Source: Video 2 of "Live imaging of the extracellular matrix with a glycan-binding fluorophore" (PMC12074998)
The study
The authors make Rhobo6, a small fluorescent dye designed to stay outside cells and to become brighter when it binds reversibly to glycans, the sugar chains carried by most extracellular matrix components. They test it as a wash-free stain on purified materials, cultured cells, living tissues and whole organisms.

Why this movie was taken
It is part of the tests in non-mammalian organisms. A zebrafish larva, 8 days post fertilization (genotype not stated), is anaesthetised with MS-222 and embedded in low-melting agarose, with the agarose around the tail removed. It is bathed in tank water with 5 µM Rhobo6. The tail fin was cut with a fine tungsten needle to let the dye in, and the fish was incubated for 30 min before imaging. Single panel, greyscale: brightness is Rhobo6 fluorescence. There are 20 frames; the printed clock runs from 0 to 95 min, so about 5 min apart if evenly spaced. Scale bar 100 µm. Whether frames are projections is not stated in the text available.

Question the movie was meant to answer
Where does Rhobo6 signal appear in a living, wounded larval tail, and what happens to the labelled structures and the wound over time?

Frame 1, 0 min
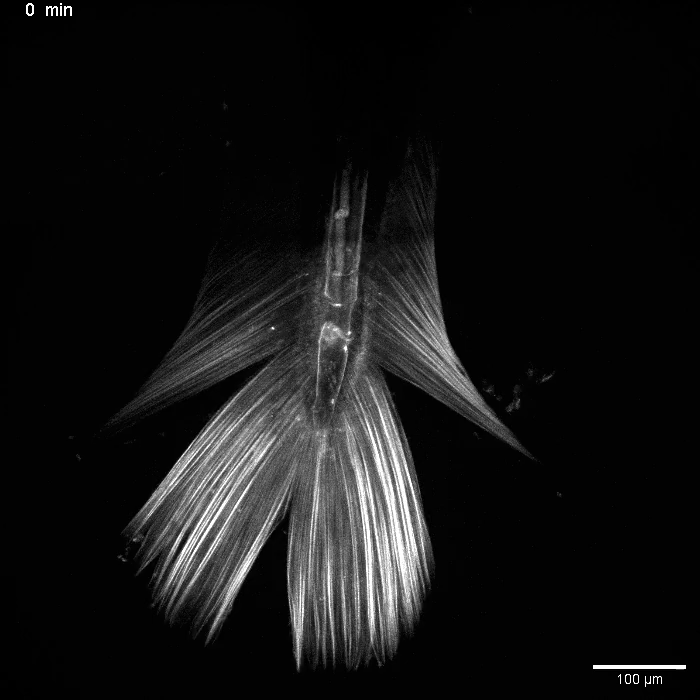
This is the tail of a living zebrafish larva, where a thin fin fold surrounds the end of the notochord. The fold is two epidermal sheets with a collagenous matrix and sparse mesenchyme between them. It is stiffened by actinotrichia, which other work shows are tapered rods of collagens and actinodin proteins that also guide migrating mesenchymal cells. The notochord is a turgid rod of vacuolated cells held in a matrix sheath. Intact epidermis normally seals this interior from the water, so the needle cuts give Rhobo6, which stays outside cells, a way in. The experiment asks which matrix it labels, and whether that matrix moves as the wounded tissue responds.

After the 30 min incubation, the dye has already reached the inner matrix. Actinotrichia dominate the signal, fanning out from the notochord tip toward the fin margin, and deep clefts, presumably the cuts, split the fold into separate lobes. Rhobo6 also outlines the notochord, probably at its sheath. That outline is interrupted near the tip, with bright caps on either side of the gap, which could mean needle damage or a kink out of focus. Labelling fades toward the trunk, perhaps because dye has penetrated less there or because the tissue is thicker. Cells are not outlined well enough to judge their wound response.

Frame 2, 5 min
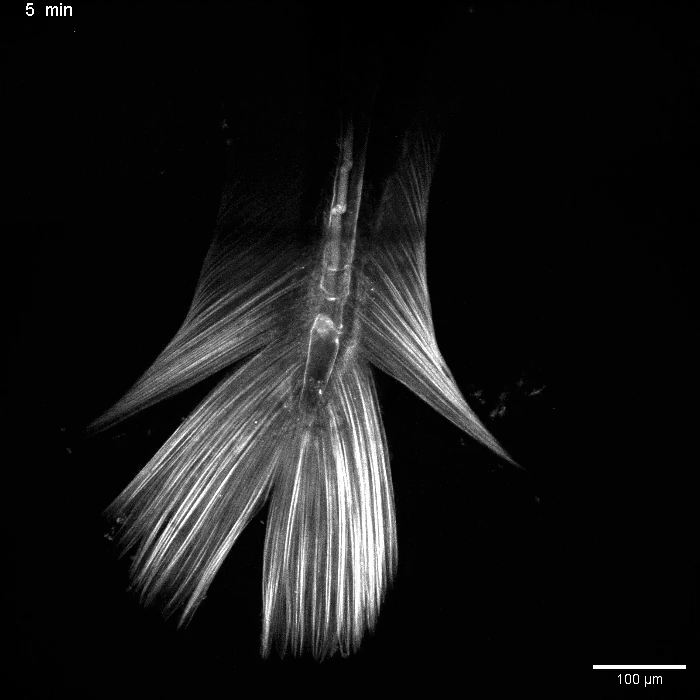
The tail tip has swung toward one side while the region nearer the trunk stayed almost in place. The shift grows from a few micrometres along the proximal notochord to nearly 40 µm at the fin margin. Actinotrichia keep their spacing and apparent length, so this matrix scaffold is being carried along by bending rather than reorganised. The tail is free of agarose, so the cause is probably passive settling, though a slow change in muscle tone despite the MS-222 cannot be excluded.

The cleft on the side of the bend narrows and the opposite one opens slightly, as bending alone would produce; neither shows wound closure. The interruption in the notochord outline persists, with the terminal segment angled further over, which favours a real kink or break there.

Rhobo6 is still soaking into the tissue. It outlines about 50 µm more of the notochord toward the trunk, and the fold beside the notochord and both side flaps brighten by half or more, while the already bright rods of the main lobe hardly change. Gain in the least stained regions suits dye spreading inward from the cuts, although tilt into focus may add to it.

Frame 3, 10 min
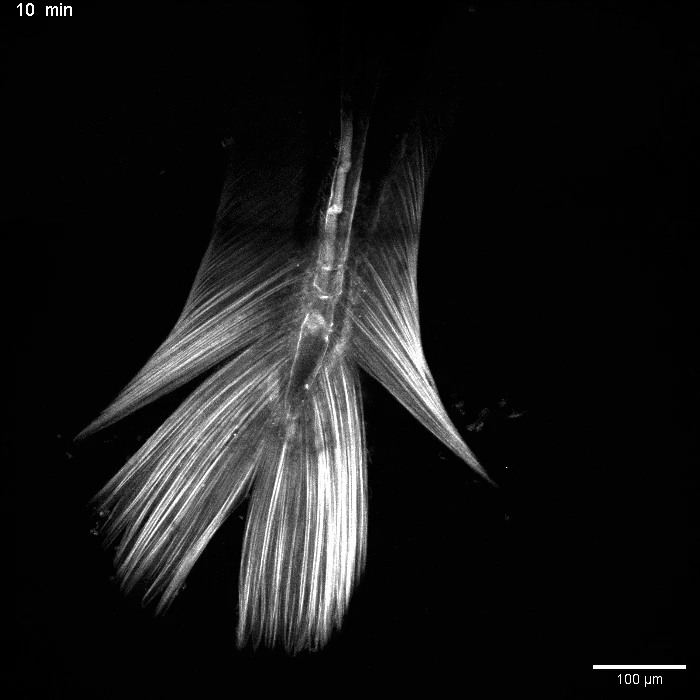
The tail keeps bending toward the same side, and the cut fin is still being carried along by it. The free end of the main fin lobe shifts another 25 to 35 µm, while the notochord near its gap moves only about 10 µm. A slow, one-way drift over two intervals fits passive settling better than a twitch, though changing muscle tone remains possible. Actinotrichia keep their spacing and length, so the scaffold is not visibly remodelling. The cleft on the inner side of the bend narrows further as its lobes crowd together, while the opposite cleft barely changes; there is still no sign of closure.

Rhobo6 uptake continues well away from the main lobe. The fold beside the notochord and the base of the inner half gain about a quarter in brightness, and the visible notochord outline advances another 15 µm or so toward the trunk. On the outer side of the main lobe, the rods are much brighter beyond an abrupt proximal border, where a dim band crosses them about 25 µm past the notochord tip; only a fainter band lay level with the tip five minutes ago. General uptake does not explain so sharp a border. The band could be a wrinkle or the edge of unlabelled tissue lying over the rods, or part of the fold tilting out of focus. The notochord gap persists, and the segment beyond it leans further.

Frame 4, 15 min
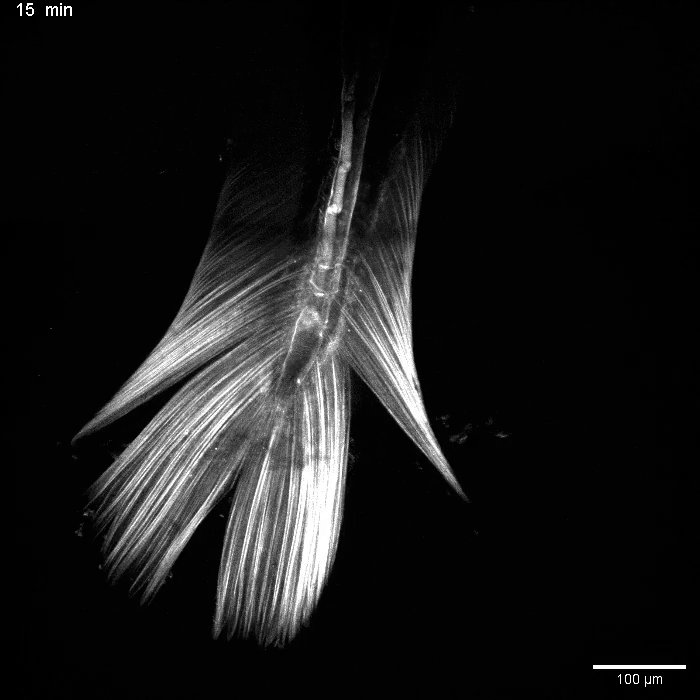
The tail is still bending slowly the same way, carrying its cut fin with it. The free ends of the main fin lobes move about 20 to 30 µm and the separated flap on the outer side swings about 30 to 35 µm, while the proximal notochord hardly moves. The inner-side flap moves little, so the adjacent lobe closes in and their cleft narrows a little more. Passive settling remains the likeliest cause of this swing.

Something else moves independently of the bend. The dim band across the main lobe now lies about 45 µm beyond the notochord tip, having slid some 20 µm toward the cut end, while the rods keep their length and stay continuous. It spans the outer half and reaches the dark tissue around the apex of the central split. Because it travels along the rods, it is neither a fixed imaging seam nor a patch of altered matrix. An unlabelled epidermal sheet sliding over the scaffold toward the wound could do this; in other work basal epidermal cells migrate toward such cuts (PMC7721437). A travelling wrinkle or shadow remains possible, since no cell is labelled.

The split's apex stays in place and shows no closure. The inner flap keeps brightening as dye spreads.

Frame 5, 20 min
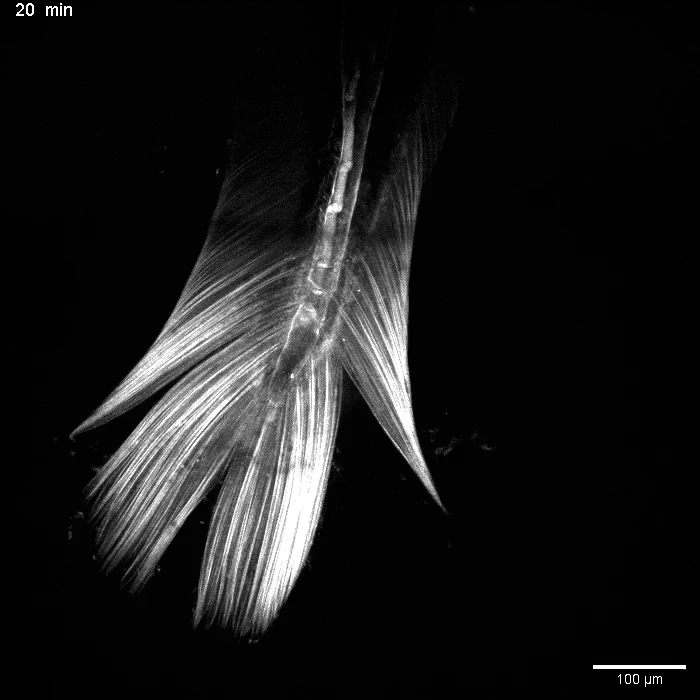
The cut tail is still swinging slowly the same way, and most of this interval's motion comes from the outer half of the main fin lobe pivoting around its base beside the notochord tip. Its free end moves about 25 to 30 µm, against roughly 15 µm for the inner half, so the split between them narrows by about 10 µm at its mouth. The outer flap swings about 25 µm, while the inner flap and proximal notochord barely move. The actinotrichia of the outer half keep much the same curvature and spacing as they swing, suggesting a stiff array hinging on softer tissue at its base. Settling remains the likeliest cause, with no clear slowing yet.

The dim band slides another 15 to 20 µm along the rods, to about 60 µm beyond the notochord tip, and again outpaces any shift of the rods themselves. A steady advance of 3 to 4 µm per minute toward the cut fits a moving tissue sheet or wrinkle better than focus.

Where the outer flap meets the main lobe, a very faint, rod-free haze fills the apex of the cleft for about 30 µm. It may be epidermis beginning to web the corner, although stray light between converging bright edges could contribute. The closed end of the central split has advanced only about 5 µm, within error.

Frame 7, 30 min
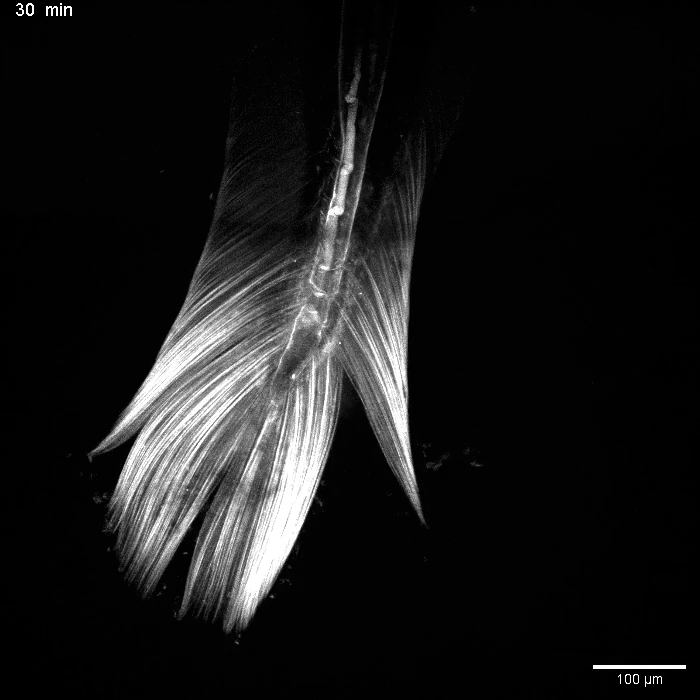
The wounded fin fold is now folding in on itself, like a closing fan, rather than simply bending with the tail. The outer half of the main lobe and the outer flap swing about 20 to 25 µm toward the fin's midline, mostly in the first five minutes, then slow. The inner half and inner flap then move the opposite way by about 15 to 30 µm. The mouth of the central split shrinks from roughly 65 to 35 µm, and the inner cleft nearly shuts, while the notochord hardly moves.

The central split also shortens from its apex. Its closed end moves about 30 µm toward the cut margin, and weak signal, dimmer than the rods, occupies the corner it leaves. Over the same ten minutes the dim band slides from about 60 to 93 µm beyond the notochord tip. Together these suggest epidermis moving toward the cut and drawing the edges together. In younger larvae, lacerated fin tissue contracts over 15 to 20 min after wounding (PMC7721437); this folding comes about an hour after the cuts, so it would be a late phase. Curling or overlap of the lobes could also narrow the split, and Rhobo6 does not show the cells.

Actinotrichia remain continuous, but tilt and crowd together. Brighter signal on the inner side probably reflects this packing and continued dye uptake, without requiring new matrix.

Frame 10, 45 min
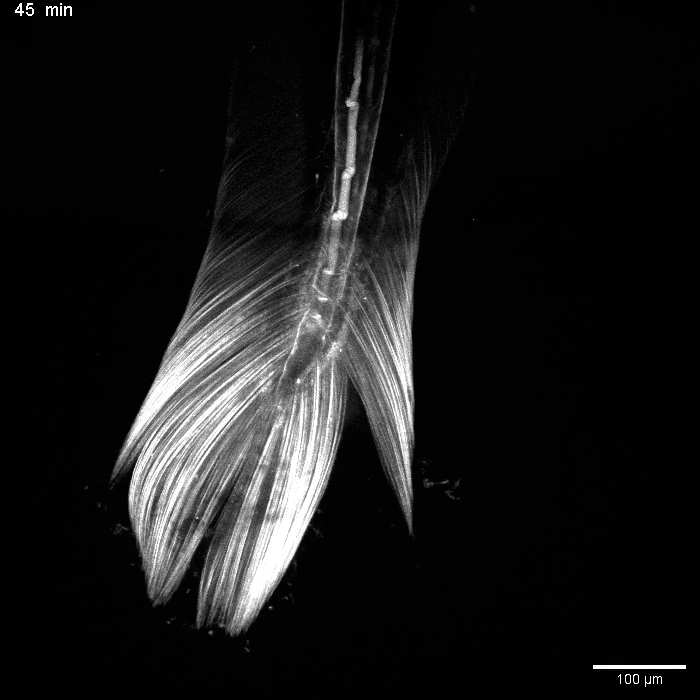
Each cut lobe is now drawing its own free edge together, which points more to local contraction at the wound margin than to settling of the tail. In the inner half of the main lobe, a ragged end about 85 µm wide gathers into a tip about 20 µm across, mostly within ten minutes. The outer half narrows less. Both side flaps also swing toward the midline, the inner by about 40 µm and the outer by about 20 µm, while the notochord barely moves.

The actinotrichia stay continuous but bow inward and converge toward the tips, so the rods yield to a load they seem not to generate. In other larval fins, basal epidermal cells migrate to a wound while the superficial layer contracts like a purse string (PMC7721437); either could supply the load here, and out-of-plane curling remains possible. Brighter signal in places probably reflects tighter packing.

The closed end of the central split advances another 15 µm or so, nearly all in the first ten minutes, and then stops. The dim band decelerates in step and halts about 105 µm beyond the notochord tip. That shared timing suggests one tissue movement is ending. The mouth of the split stays near 40 µm, so the lobe ends are not joined.

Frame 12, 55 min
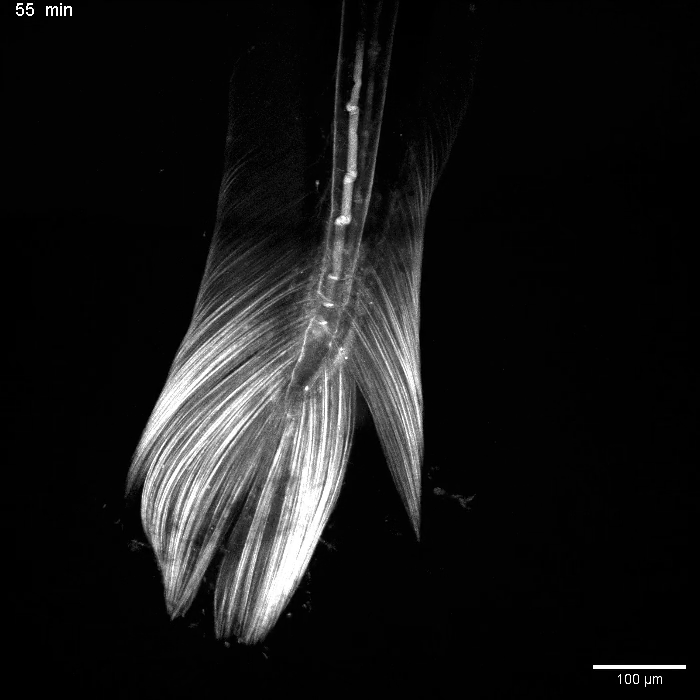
The tail is now swinging back as one piece, away from the side it first bent toward, and the gathering of the cut edges has largely stalled. Both halves of the main lobe travel about 20 to 25 µm, the inner flap about 18 µm and the outer flap about 10 µm. The notochord tip follows by about 13 µm and the proximal notochord by only about 6 µm, mainly along the body axis. Shared direction and growing displacement toward the free ends point to slow unbending of the whole tail, slightly faster in the first five minutes. Elastic recoil, shifting support or changing muscle tone could drive it.

The inner lobe's tip tapers slightly more, but the outer lobe's end stays about 45 µm wide. The closed end of the central split holds its place, as does the dim band across the rods, so the movement that shortened the split has stopped without the edges pulling apart again. Weak signal stays in the narrowed apex, while the rest of the split remains open. Actinotrichia keep their bowed, convergent packing as they are carried along.

Rhobo6 signal across the fin has begun to fall, by nearly a tenth, while the notochord outline nearest the trunk still brightens. Bleaching under repeated imaging, offset where dye is still arriving, could explain both.

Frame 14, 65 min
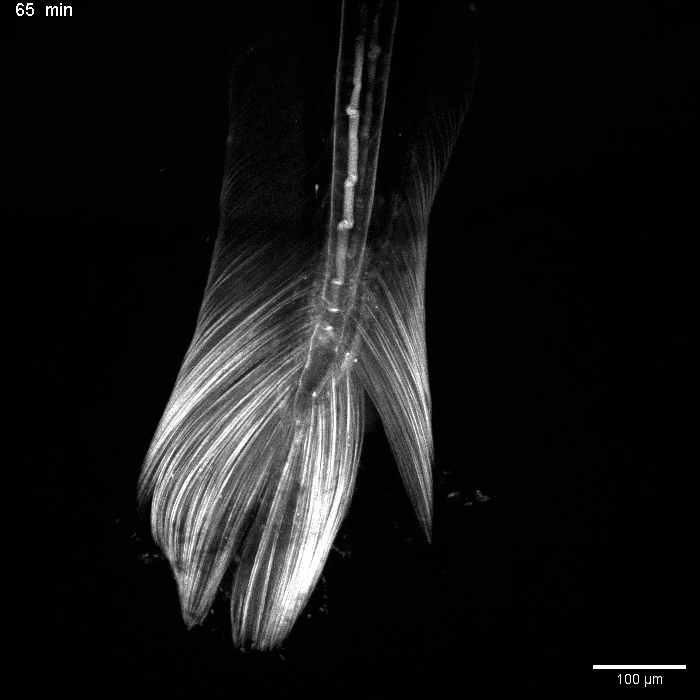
The wounded tail keeps unbending as one piece, but unevenly. The main lobe's halves travel about 18 to 21 µm and the flaps about 13 to 16 µm, with more than two-thirds of it in the first five minutes, against 11 to 14 µm at the notochord tip and 5 to 6 µm, mainly tailward, farther up. One slow step could be decaying elastic recoil or only a pause. Loose material beside the fin moves similarly, so shifting support or surrounding medium may contribute.

Wound-edge gathering has stopped: the outer half's end stays about 45 µm wide, and the closed end of the central split keeps its place, with weak signal still in its apex. A clump like the nearby debris touches both edges farther out, which is not tissue bridging them. Any contractile pull is probably balanced by resistance from the bowed actinotrichia, which keep their packing.

Inside the notochord outline, a beaded Rhobo6-positive strand moves tailward without clearly changing form, and a fainter parallel strand lies beside it. They may be matrix or extracellular space around vacuolated cells, though their identity is uncertain. Fin signal falls by about another tenth in bright and dim regions alike, which favours bleaching over tilt and does not mean matrix is lost.

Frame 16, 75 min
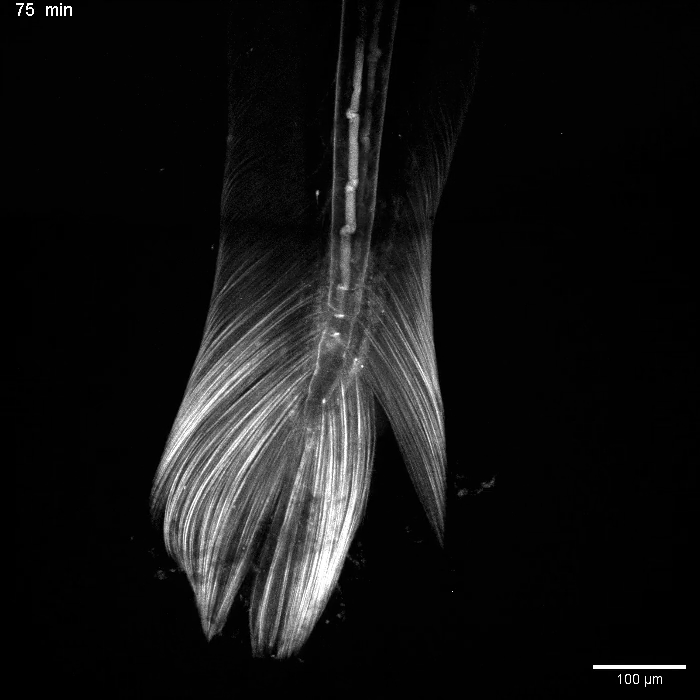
The tail keeps unbending as a unit at a steady pace: the main lobe's halves move about 23 to 26 µm, nearly evenly across both five-minute steps, so simple decaying elastic recoil fits less well. Slowly changing muscle tone or a shifting support could sustain this pace. Displacement still grows outward, from 3 to 6 µm along the proximal notochord strand to 12 to 15 µm at the notochord tip. Debris beside the lobes travels with them, but a more distant clump ends up displaced trunkward, which argues against uniform drift of the whole medium.

The cut edges remain in mechanical stalemate. The outer half's end stays about 45 µm wide, and the central split neither shortens nor reopens, although the inner half's frayed tip sharpens slightly, possibly from residual contraction or curling. Actinotrichia remain bowed, continuous and closely packed.

Signal falls by nearly another tenth, in the weakly labelled fin as well as in the brightest rods, while the notochord outline nearest the trunk holds steady. Fin-wide fading without loss of rods fits bleaching, despite exchange of the reversible dye, better than tilt of particular rods.

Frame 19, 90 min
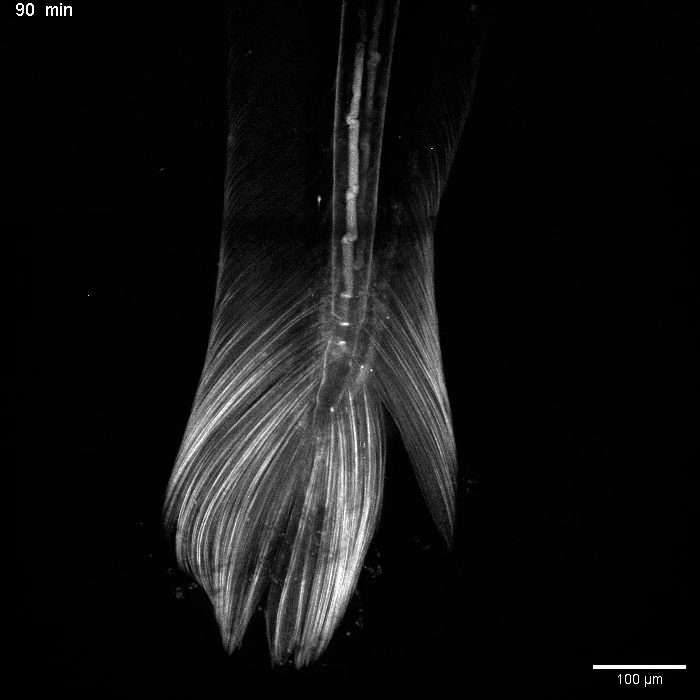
The tail keeps unbending as one piece, but more slowly. The main lobe's halves travel about 21 to 26 µm in fifteen minutes, roughly 7 to 9 µm per five-minute step against about 12 before, with no sudden step. This makes the sustained pace at 75 min look less decisive against damped elastic recoil, although muscle tone or a moving support could also be fading. The inner flap moves about 19 µm, the outer about 10 µm and the notochord tip about 13 µm.

The beaded notochord strand slides tailward, by about 4 to 6 µm nearest the trunk and 8 to 10 µm farther along. Its beads separate by only a few percent, near measurement error, so slight straightening or tilt would suffice.

The apical part of the central split is filling in. A rod-free strip about 25 µm wide now carries weak, speckled signal where a darker channel ran ten minutes ago; its darkest part roughly doubles in brightness while the rods beside it fade. Epidermis spreading between the edges could produce this, as could an overlapping lobe margin or trapped debris like the specks nearby. The split's mouth stays open at about 45 µm and the outer half's end about 45 µm wide. Actinotrichia stay continuous and bowed while the whole fin dims by about 15%, consistent with bleaching.

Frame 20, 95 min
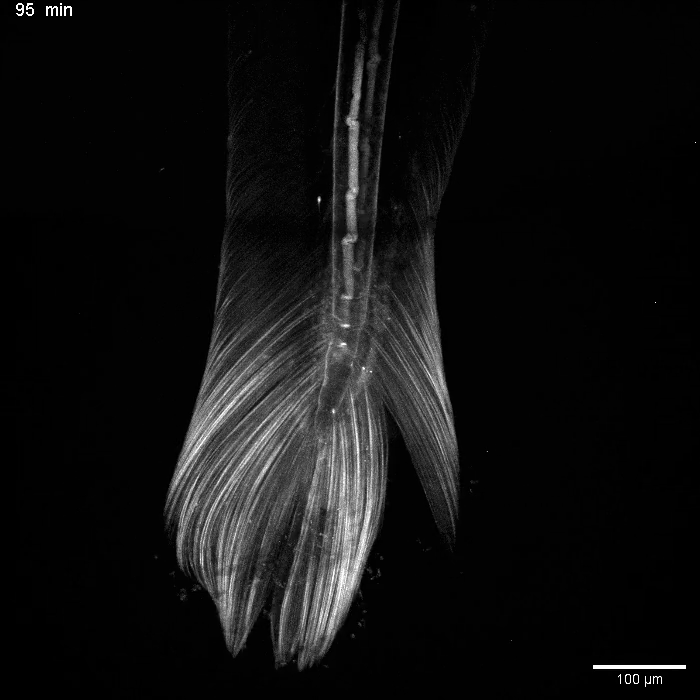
The tail's unbending is nearly spent. The free ends of the main lobe advance only about 3 to 5 µm in this interval, roughly half the previous pace, and the notochord tip and its beaded strand shift about 1 to 3 µm. This slowing fits damped relaxation better than sustained muscle tone. However, debris beside the fin moves a similar few micrometres, so a slowly settling support or local flow remains possible.

The lobes stay tapered, and the split between them is open at its mouth but no longer dark near its apex, where weak, granular, rod-free signal spans it. This looks like partial bridging from the apex outward, probably by epidermis, although overlapping lobe edges or debris cannot be excluded without depth or a cell marker. No actinotrichia cross it, so the matrix scaffold itself is not rejoined.

Across the movie, Rhobo6 has mainly marked the actinotrichia and notochord. The rods bend, crowd together and are carried along, and they fade without visible loss, so this is a preserved scaffold deformed by the wounded tissue. Contraction or migration of the unlabelled epidermis probably contributed to the earlier gathering, but re-epithelialisation cannot be confirmed from this signal.

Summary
The larval fin fold is two epidermal sheets around a matrix interior stiffened by actinotrichia. Rhobo6 probably enters through the cuts. At 0 min it labels fanned actinotrichia and the distal notochord outline. Over the first 20 min the side flaps and trunkward fold brighten strongly, and by 45 min the visible outline reaches the trunkward edge of the field, about 180 µm farther, although internal landmarks hardly move. Dye is therefore probably spreading inward, with tilt into focus possibly adding.

From 0 to about 20 min the free tail bends to one side, carrying the actinotrichia. From about 5 to 40 min a dim band slides roughly 100 µm along the rods toward the cut end and then stops. Between 20 and 45 min the lobes fold together, their ragged ends taper and the central split shortens from its apex by about 50 µm. The rods bow and converge under a load probably supplied by wounded epidermis or by curling. From 45 to 95 min the tail unbends as one piece and slows at the end, which fits damped recoil or a settling support, while the tapered ends persist. The fin's signal falls by more than a third from about 45 min, in bright and dim parts alike. Bleaching is the simplest explanation, and no rods visibly disappear.

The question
Rhobo6 appears mainly along actinotrichia, the notochord outline (probably its sheath) and a beaded strand inside it; the 0, 15 and 45 min frames show this clearly. Identities rest on anatomy, since there is no second marker. Over time the labelled rods bend and crowd but stay continuous, the label becomes visible farther trunkward (0 to 45 min), and fin brightness rises and later fades.

The wound answer is partial. The cut lobes gather by 45 min, one side cleft nearly shuts, and the closed end of the central split moves from about 100 to nearly 160 µm beyond the notochord tip. By 90 to 95 min weak, rod-free signal spans the apical split, while the lobe ends remain separate. This is consistent with closure from the apex, but cells are unlabelled, so neither re-epithelialisation nor healing is proved.

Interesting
First, the dim band travels along the rods at about 4 µm per minute, slows, and stops at about 40 min, together with the shortening of the split and much of the tapering. This could be epidermis moving over a fixed scaffold toward the wound and then stalling against stiff actinotrichia. In younger larvae, epidermal migration ends within about 15 to 20 min of injury (PMC7721437), so this would be unusually late. I am confident of the movement, but only moderately of its cause. Imaging myosin and epidermal membranes in z-stacks, with and without a myosin or actin inhibitor, would separate migration, contraction, curling and shadow.

Second, the strand inside the notochord outline has bright joints, more closely spaced toward the tip, and a fainter parallel strand appears beside it. They may be extracellular space or matrix between vacuolated cells, reached by dye through the damaged tip. Their presence is clear but their identity is a guess. A vacuolated-cell membrane reporter, and cuts that spare the notochord, would test this.

Third, label advances trunkward along the notochord and fin folds, suggesting that the matrix offers a path for dye. It kept advancing when the tail reversed its bend, which weakens tilt as the sole cause; confidence is moderate. Volumetric imaging from dye addition, with a non-binding tracer and uncut controls, would separate transport, binding and focus.

